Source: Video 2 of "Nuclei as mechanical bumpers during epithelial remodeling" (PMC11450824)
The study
The authors film living early Drosophila embryos during germband extension (GBE), when epithelial cells intercalate and the tissue lengthens along the anterior-posterior axis. They ask how nuclei, which are large relative to the cells, relate to the changes in cell shape and arrangement.

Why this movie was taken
It is part of the basic description of nuclei in control embryos (label "control"). Nuclei carry RFP:NLS (grey). A central group of segmented nuclei is overlaid with colour giving each one's major-to-minor axis ratio in the image plane: blue is rounder, hotter colours (towards orange or red) are more elongated. The matching figure is a spinning disk confocal slice about 10 µm below the apical surface, so only the cross-section of a nucleus in the imaged plane is seen. Cell outlines are not evident in the frames supplied. One panel; 15 s per frame, printed clock from -15.00 to 24.75 min, with 0 presumably the onset of GBE. Scale bar 10 µm.

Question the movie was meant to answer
What happens, if anything, to the in-plane shape of nuclei before and during germband extension?

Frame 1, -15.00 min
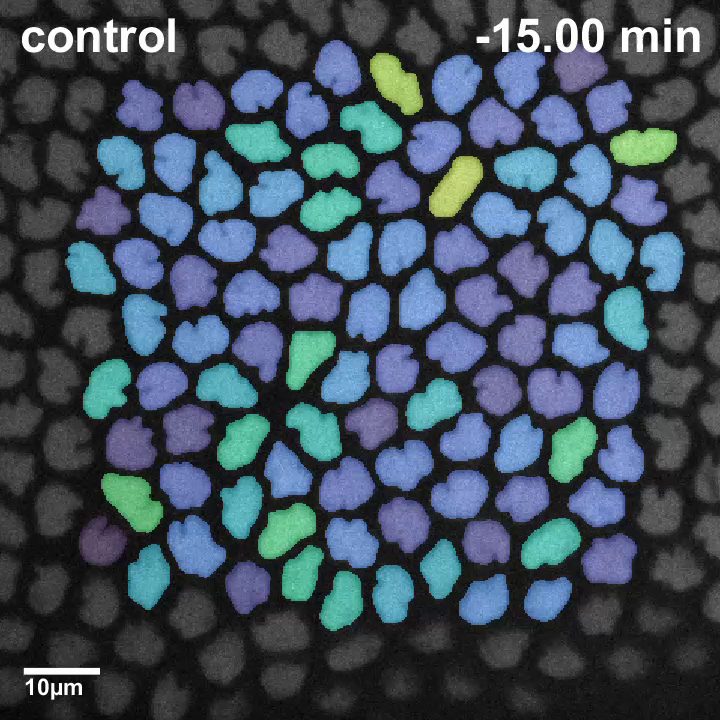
The tissue is the lateral epithelium of a Drosophila embryo, a single sheet of tall columnar cells with one large nucleus each. RFP:NLS fills the interphase nucleoplasm, so the dark mesh between nuclei is cytoplasm plus unlabelled cell borders. In GBE, as known from other work, planar-polarised myosin II and adhesion remodelling shrink contacts between anterior-posterior neighbours. Cells then exchange neighbours and the tissue narrows dorsoventrally while lengthening along the anterior-posterior axis. A nucleus nearly as wide as its cell could obstruct these moves, be deformed by them, or shift along the apical-basal axis; the movie tests the first signs of this through cross-sectional shape.

Fifteen minutes before clock zero, the sheet is still in its pre-extension packing, probably around the end of cellularization. Nuclei roughly 6–8 µm across lie closely spaced in one plane, leaving only narrow cytoplasmic gaps. Most have low axis ratios, while a scattered minority are clearly elongated, with no obvious common orientation. Low ratio does not mean smooth: many envelopes are notched or lobed, probably the lamina- and microtubule-dependent folding known at this stage. This varied, mostly compact population is the baseline; a single slice cannot reveal nuclear height or tilt.

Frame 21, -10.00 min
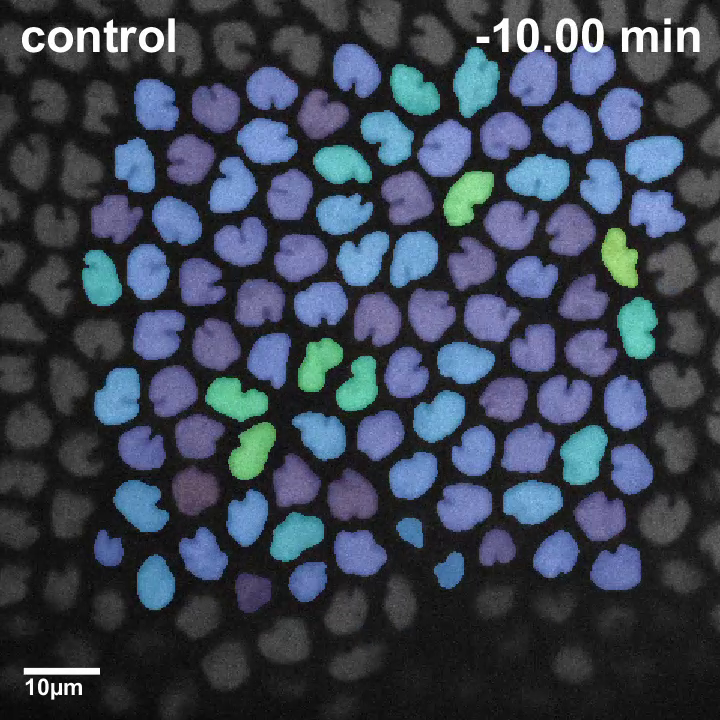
Nuclei become slightly more compact in plane over these five minutes while the sheet keeps its pre-extension arrangement. Among nuclei followed throughout, the median axis ratio falls from about 1.33 to 1.25, and neighbours stay together as the field shifts by only about 2 µm, so no intercalation is evident. The trend is not uniform: one nucleus near the side of the tracked group steadily elongates, and several around a persistent nucleus-free gap stay elongated. That gap may belong to a cell whose nucleus lies at another depth.

The envelopes also appear to simplify: several star-shaped or multiply notched outlines give way to a rounded body with one deep cleft. Forces on the envelope may be relaxing or reorganising, although a different optical level through a folded nucleus could look similar.

Nuclei also start to sink. Typical sections lose about a tenth of their area, and along one margin they shrink and disappear. A companion depth-coded movie of these same nuclei (the paper's Video 3) shows midplanes leaving their common level for more basal positions, deepest at that margin. If the margin is ventral, early mesoderm invagination could be responsible. The small sections there do not measure true nuclear size or shape.

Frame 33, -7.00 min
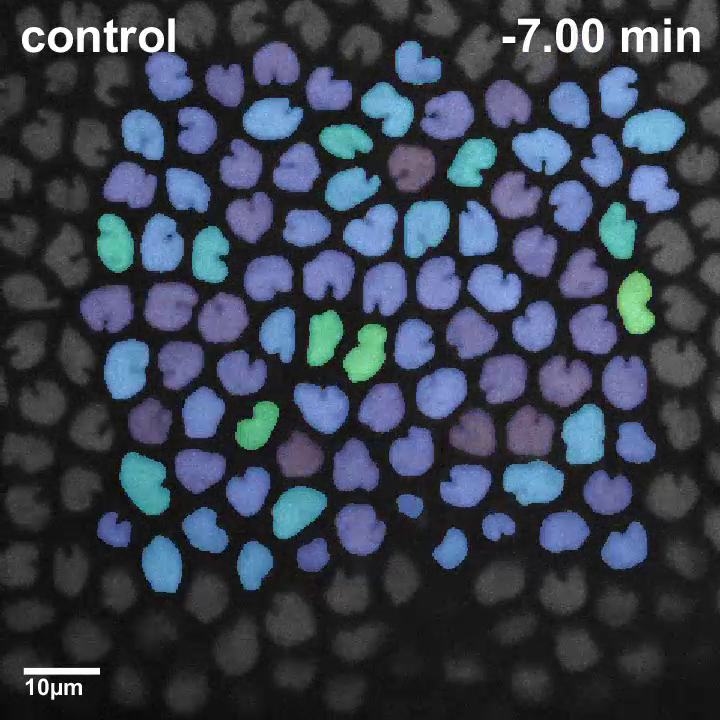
The sheet moves as a unit, about 3–4 µm away from the margin where nuclei lie deepest, without visible neighbour exchange. If that margin is ventral, this is a small dorsalward shift, as reported for ectoderm before mesoderm invagination (PMC11081494); whole-embryo rolling is an alternative. Some sections along this margin shrink further while another enlarges, so depth changes are not uniform, although the companion depth-coded movie shows the nuclei as a group still sinking.

The nuclei show no sustained population-wide elongation, the median ratio staying near 1.25. Individual shapes fluctuate: one central nucleus lengthens and recovers within about two minutes, and of two neighbours at the side of the group, one rounds as the other elongates. Around the nucleus-free gap, one nucleus rounds up while three stay elongated, suggesting locally varying constraint, probably from cytoskeletal forces or crowding.

Single deep clefts remain common in otherwise compact nuclei, so the folded envelope persists and low axis ratio still does not mean a smooth nucleus.

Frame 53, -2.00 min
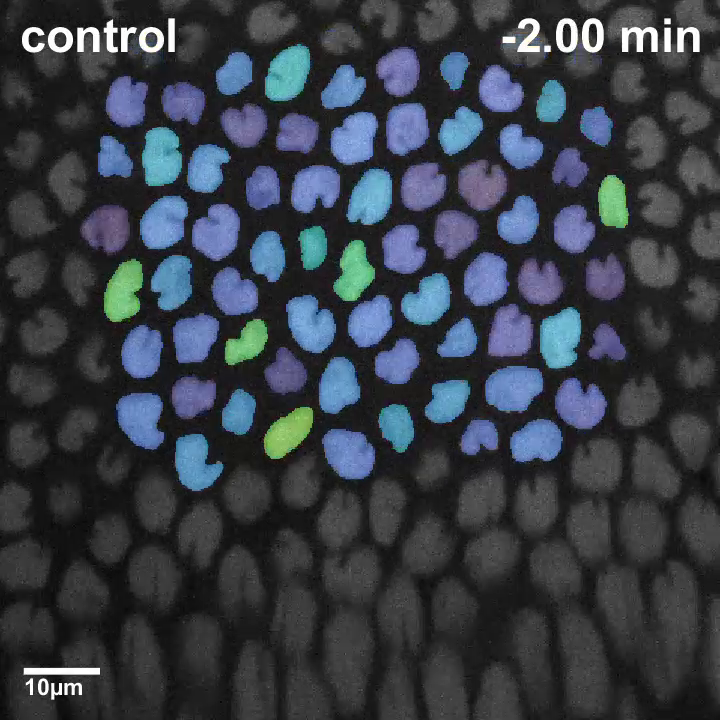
The epithelium now slides as an intact sheet, about 12 µm away from the presumed ventral margin, at nearly 3 µm/min between about -5 and -3 min and then more slowly. Familiar clusters keep their neighbours, and the tracked group only lengthens by about 5% dorsoventrally and narrows by about 4% along the other axis, so this is displacement rather than intercalation.

Behind the moving sheet, untracked nuclei come into the plane, and those nearest the margin become strongly elongated along the direction of travel. In other work, peripheral mesoderm cells stretch toward the constricting ventral midline before the lateral ectoderm moves in (PMC4846315), so these could be mesodermal nuclei drawn out with their cells. Dorsal cells also stretch as the mesoderm folds inward, so a dorsal margin is not excluded; no marker reports the axis, and oblique slicing of tall nuclei could look alike.

Tracked nuclei stay mostly compact and cleft, with a modest rise in median ratio (about 1.22 to 1.31); the elongated ones lie mostly dorsoventrally. Their sections shrink by about a tenth and roughly a fifth leave the scored set. The companion depth-coded movie puts the nuclei at their deepest about now, so depth rather than nuclear shrinkage probably explains this.

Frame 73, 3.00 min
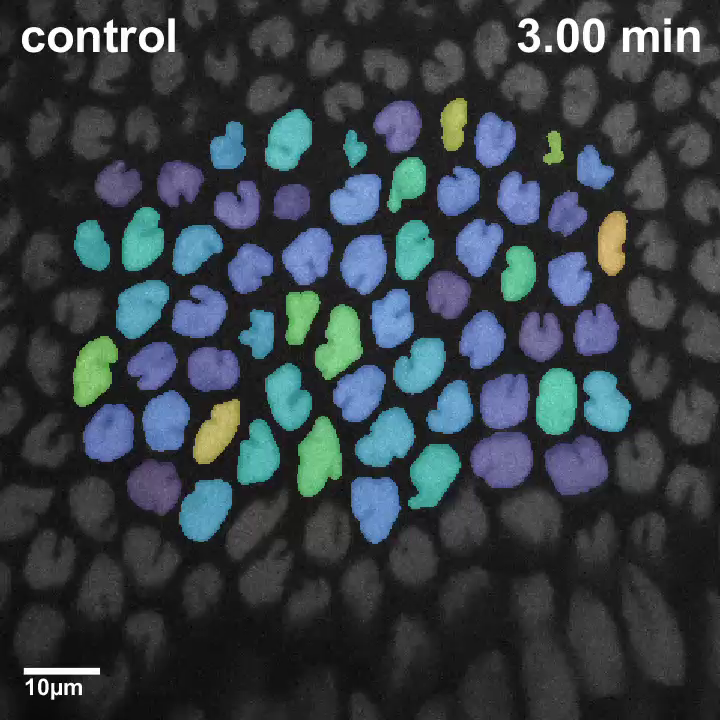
The sheet reverses at about -1 min and moves some 10 µm back toward the presumed ventral margin, speeding up to nearly 4 µm/min. As it turns, nuclei at that margin elongate further, dim and leave the slice, opening a nucleus-free zone within about a minute. This fits the rapid phase of mesoderm internalisation, when lateral ectoderm shifts ventrally as a cohort (PMC4846315). The furrow itself is not seen, so other bending of the tissue remains possible.

Nuclei now show their first broad elongation. Between -1 and 1 min, 24 of 57 followed nuclei lengthen while only 3 shorten; high ratios peak at over a third of scored nuclei near 1–2 min and are slightly rarer by 3 min. Several around the former nucleus-free gap stay long, while many others remain compact. About four-fifths of the elongated nuclei lie within 30° of the dorsoventral axis, so nuclei are not stretched along the extending body axis. Ectodermal cells themselves stretch dorsoventrally under mesoderm pull until a few minutes into GBE (PMC11081494), so nuclei probably follow cell shape, though membranes are unlabelled.

Axial spreading starts after about 0 min and reaches about 3% per minute, but I see no clear neighbour exchange. Sections regain area, and ratios of tiny fragments at the opposite margin reflect depth, not true shape.

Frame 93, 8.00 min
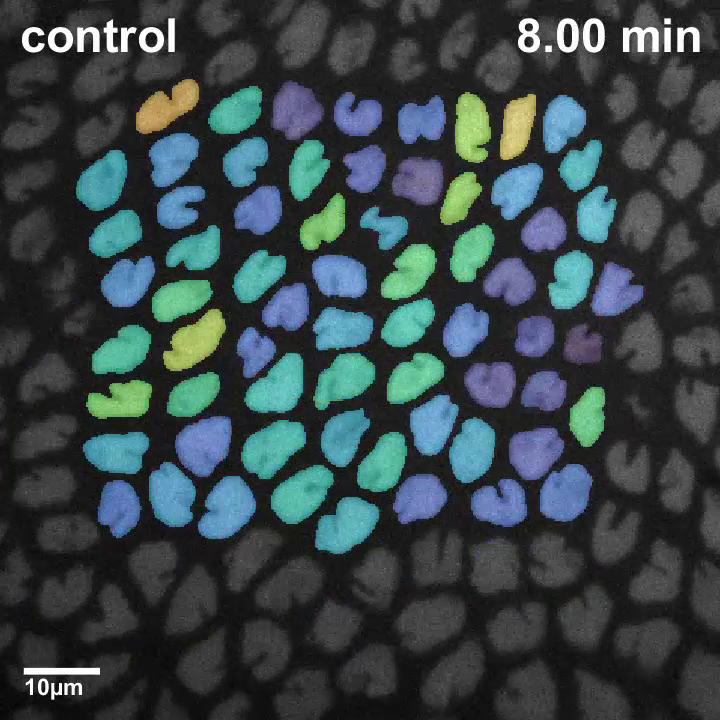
The germband is now converging and extending. Around a persistently tapered nucleus, neighbours along the presumed anterior-posterior axis spread by about a third, while dorsoventral spacing falls by roughly 12%. Near it, two nuclei separate as another moves between them, probably a neighbour exchange, though cell contacts are invisible.

Nuclear elongation becomes commoner, especially in the centre and presumed posterior side: about half of scored nuclei exceed a ratio of 1.5 by 8 min, against under a third at 3 min. The scored set turns over as the tissue moves, but the tapered nucleus's two side neighbours, followed individually, change from compact to clearly elongated. The long axes turn together: still mainly dorsoventral at 5 min, they are mostly oblique, about 40° from that axis, by 8 min. Nuclei probably follow changing cell shape or tissue strain, since such a shared turn is hard to explain by independent fluctuations. The opposite side keeps many compact, cleft nuclei.

The sheet also travels about 25 µm toward the presumed ventral midline, speeding up from about 4 to 6 µm/min, with dorsal nuclei moving faster than ventral ones. Continued mesoderm internalisation and dorsoventral convergence could both drive this. One nucleus grows from a sliver to a compact section, so its extreme ratio reflected depth.

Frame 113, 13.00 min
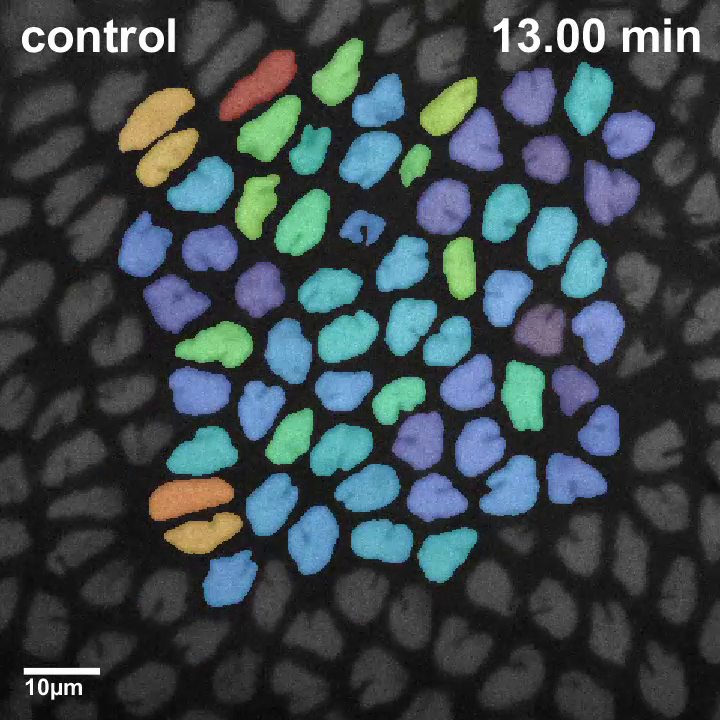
Convergent extension is at its fastest: nuclei spread axially at about 9% per minute and close up dorsoventrally at about 6%. The ventralward travel, about 6 µm/min at first, is joined by an equally fast flow along the body axis, which peaks near 11 min; the end it heads for is probably posterior, and nuclei there move fastest. From 10.5 min, an elongated pair at that side outruns a small central nucleus: their axial separation grows by about a fifth as their dorsoventral separation shrinks by about an eighth.

Nuclear elongation reaches its maximum in the scored group at about 9–10 min, when some 60% exceed a ratio of 1.5, with long axes mostly oblique and the presumed posterior side leading. By 13 min the scored fraction is near 40%, but compact nuclei enter from the opposite side as elongated ones leave. Among those followed from 11 to 13 min, more lengthen than shorten, so turnover rather than general recovery explains much of the fall. Local tissue strain probably shapes these nuclei unevenly.

Deep clefts, present in over a quarter of nuclei a little earlier, become rare. The companion depth-coded movie shows the group shifting apically meanwhile, so the slice may also be cutting a different level of each nucleus. The small central nucleus enters as slivers, then becomes a C-shaped section, so its extreme early ratio reflects depth.

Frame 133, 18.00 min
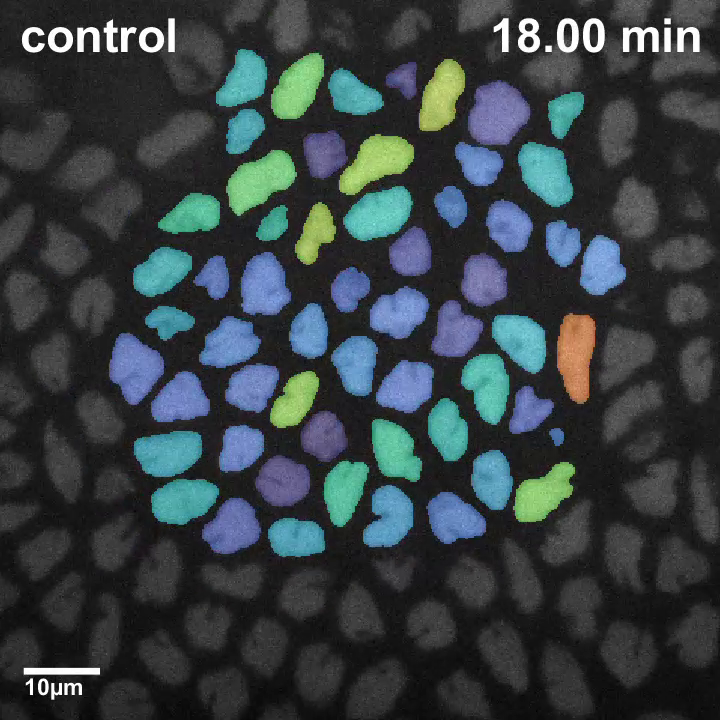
The germband keeps extending, but more slowly, and its flow becomes almost purely axial: the ventralward drift fades by about 16 min, leaving roughly 4 µm/min toward the presumed posterior. A wedge-shaped nucleus and a round one anterior to it spread steadily, their axial separation growing by over a third.

Nuclei increasingly disperse in depth. Small sections and broad nucleus-free gaps multiply; one nucleus with a full-sized section at 14.75 min is a small remnant by 18 min, and an elongated posterior one also dwindles. The companion depth-coded movie shows apical and basal nuclei side by side, their spread wider than before GBE, so this is not tissue tilt alone. Such staggering is known to need microtubules and to help cells intercalate (PMC12697561). Near the presumed dorsal-posterior margin, though, a few nuclei turn into enlarged, dim discs, perhaps entering mitosis.

Shape changes are mixed. The wedge-shaped nucleus becomes narrow and waisted, partly perhaps through its depth shift, while a strongly elongated neighbour partly recovers and the round one stays compact. At the anterior side, a large section lengthens dorsoventrally. Over the scored group, ratios change little, but the shared oblique orientation weakens, so strain no longer acts alike on all nuclei.

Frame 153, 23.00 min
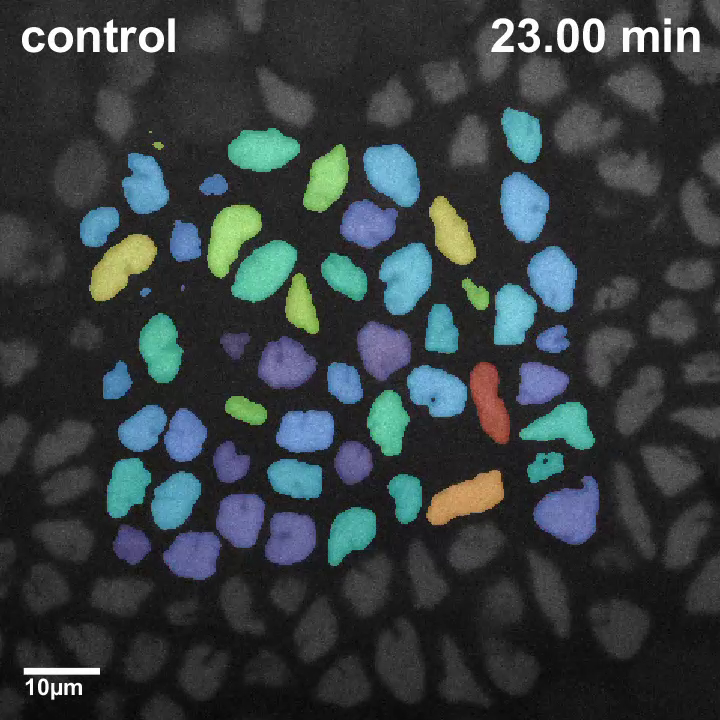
The germband continues convergent extension, with posterior nuclei outrunning anterior ones. The axial distance between a round nucleus and a strongly elongated anterior one grows by about 14%, and across the nuclei followed throughout dorsoventral spacing falls by about 15%. Posterior flow averages about 3 µm/min, and ventralward drift resumes, mainly after 21 min.

Nuclei deform further, but locally and in different directions. That round nucleus steadily becomes a tapered spindle. The strongly elongated nucleus stays stretched roughly dorsoventrally, while one just ventral to it lengthens along the extending axis. Others lengthen and then recover, and many remain compact. Crowding and changing cell shape probably act cell by cell, with no single tissue-wide stretch.

Depth exchange continues: one nucleus enters as a sliver and grows, while nearby sections shrink or vanish, so some extreme ratios are partial cuts.

At the presumed dorsal-posterior margin, a compact nucleus rounds, dims and drops from the scored set beside another large, dim disc, and more such discs gather there. This is probably mitotic entry, with RFP:NLS leaking as the envelope breaks down, since cells divide in local groups at this stage; chromosomes are unlabelled and defocus is not excluded. Part of the nucleus-free area here may therefore be dividing cells rather than nuclei at another depth.

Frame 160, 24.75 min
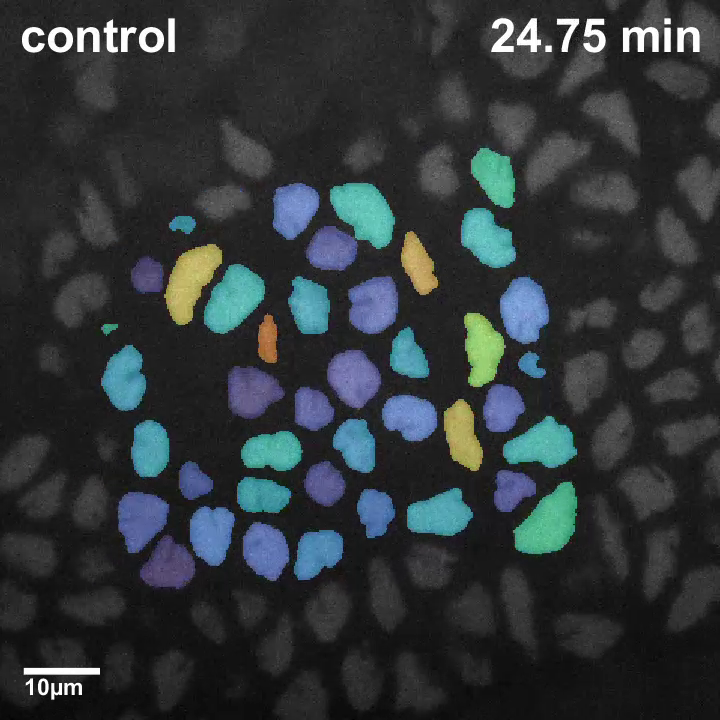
The germband is still converging at the final time point: dorsal nuclei drift at least twice as far ventralward as ventral ones, shrinking dorsoventral spacing across the scored group by roughly 6%. Axial spreading is only about 2%, with posterior flow slowing to about 2.5 µm/min.

Nuclear deformation remains local and partly reversible. The strongly elongated dorsoventral nucleus shortens, mainly after 24 min, while a neighbour just dorsal steadily lengthens. The nucleus stretched along the extending axis recovers sooner. A large anterior nucleus lengthens, whereas other nuclei become rounder. Among nuclei followed through, as many lengthen as shorten. This exchange favours transient, cell-scale constraint over permanent stretching, though cell borders are needed to confirm it.

Depth staggering continues: two small sections vanish, one perforated section becomes full and compact, and a tapered nucleus thins to a sliver, so its rising ratio probably reflects its exit from the plane. At the presumed dorsal-posterior margin, large dim discs now form a cluster, probably dividing cells. Overall, nuclei go from mostly compact shapes before GBE to a more heterogeneous population with more elongated members and only a weak common orientation.

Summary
The lateral epithelium is a single sheet of columnar cells, each nearly filled in width by its nucleus. From -15 to -7 min nuclei keep their neighbours and become slightly more compact, multiply notched envelopes give way to rounded bodies with one deep cleft, and nuclei start to sink basally. Until about -1 min the intact sheet slides away from a margin where nuclei lie deep and then stretch; it reverses as those nuclei leave the slice. Flow then runs toward that margin for over 15 min, with convergence on it. This fits a ventral margin and mesoderm invagination, but the body axes are inferred and no furrow is seen. Nuclei elongate broadly from about -1 min, at first dorsoventrally. Convergent extension is evident from nuclear spacing by 3–8 min and fastest at 8–13 min; the flow then turns posteriorward and slows. Many nuclei leave the 10 µm plane, opening nucleus-free gaps, and late dim discs at one margin are probably dividing cells. Changing cell shape and crowding probably deform and displace the nuclei, as expected if they are large, compliant bodies inside rearranging cells. Cell contacts and forces were not visible.

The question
In-plane nuclear shape goes from mostly compact before GBE to more elongated and more varied during it. The median ratio of scored nuclei falls from about 1.34 at -15 min to 1.25 at -7 min, rises to about 1.4 between -1 and 2 min, peaks near 1.6 at 9–10 min, then stays around 1.4–1.5. Orientation changes too: elongated nuclei share a dorsoventral alignment at 0–5 min and an oblique one at 8–13 min, and are only weakly aligned by 18 min and after. Nuclei followed individually lengthen around -1 to 1 min, so the early rise is not just turnover. Later the scored set shrinks and turns over, and slivers give ratios that reflect depth, so how far single nuclei deform is answered only partly. Time zero is also not firm: the companion depth movie prints a clock 10 min later on the same frames, although axial spreading starts near zero on this movie's clock. The movie does not establish cause.

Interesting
1. Nuclei lose their deep clefts quite abruptly, at about 7–11 min, close to peak elongation. Perinuclear microtubules, known to move apically off the nucleus during GBE (PMC12697561), may release the envelope, or stretching may take up slack membrane. I am fairly sure of the trend in this plane and unsure of the cause, because nuclei also change depth then. Lamin and microtubule imaging in 3D, with acute microtubule depolymerisation, would test it.

2. Nuclei disperse in depth as the tissue rearranges. The companion depth-coded movie shows the group sinking before GBE, returning apically by about 13 min and ending widely staggered. Staggering could relieve lateral crowding; I am confident it happens, less sure what it does here. Full-depth stacks with membranes, and blocking nuclear positioning, could show whether intercalation needs it.

3. The alignment of elongated nuclei turns from dorsoventral to oblique within about three minutes, and elongation is strongest at the presumed posterior side. Nuclei may report cell strain, first from mesoderm pull and then from axial extension. I am sure of the turn and moderately sure of the pattern. Mapping 3D nuclear shape against cell shape and strain, with local ablation, would test it.

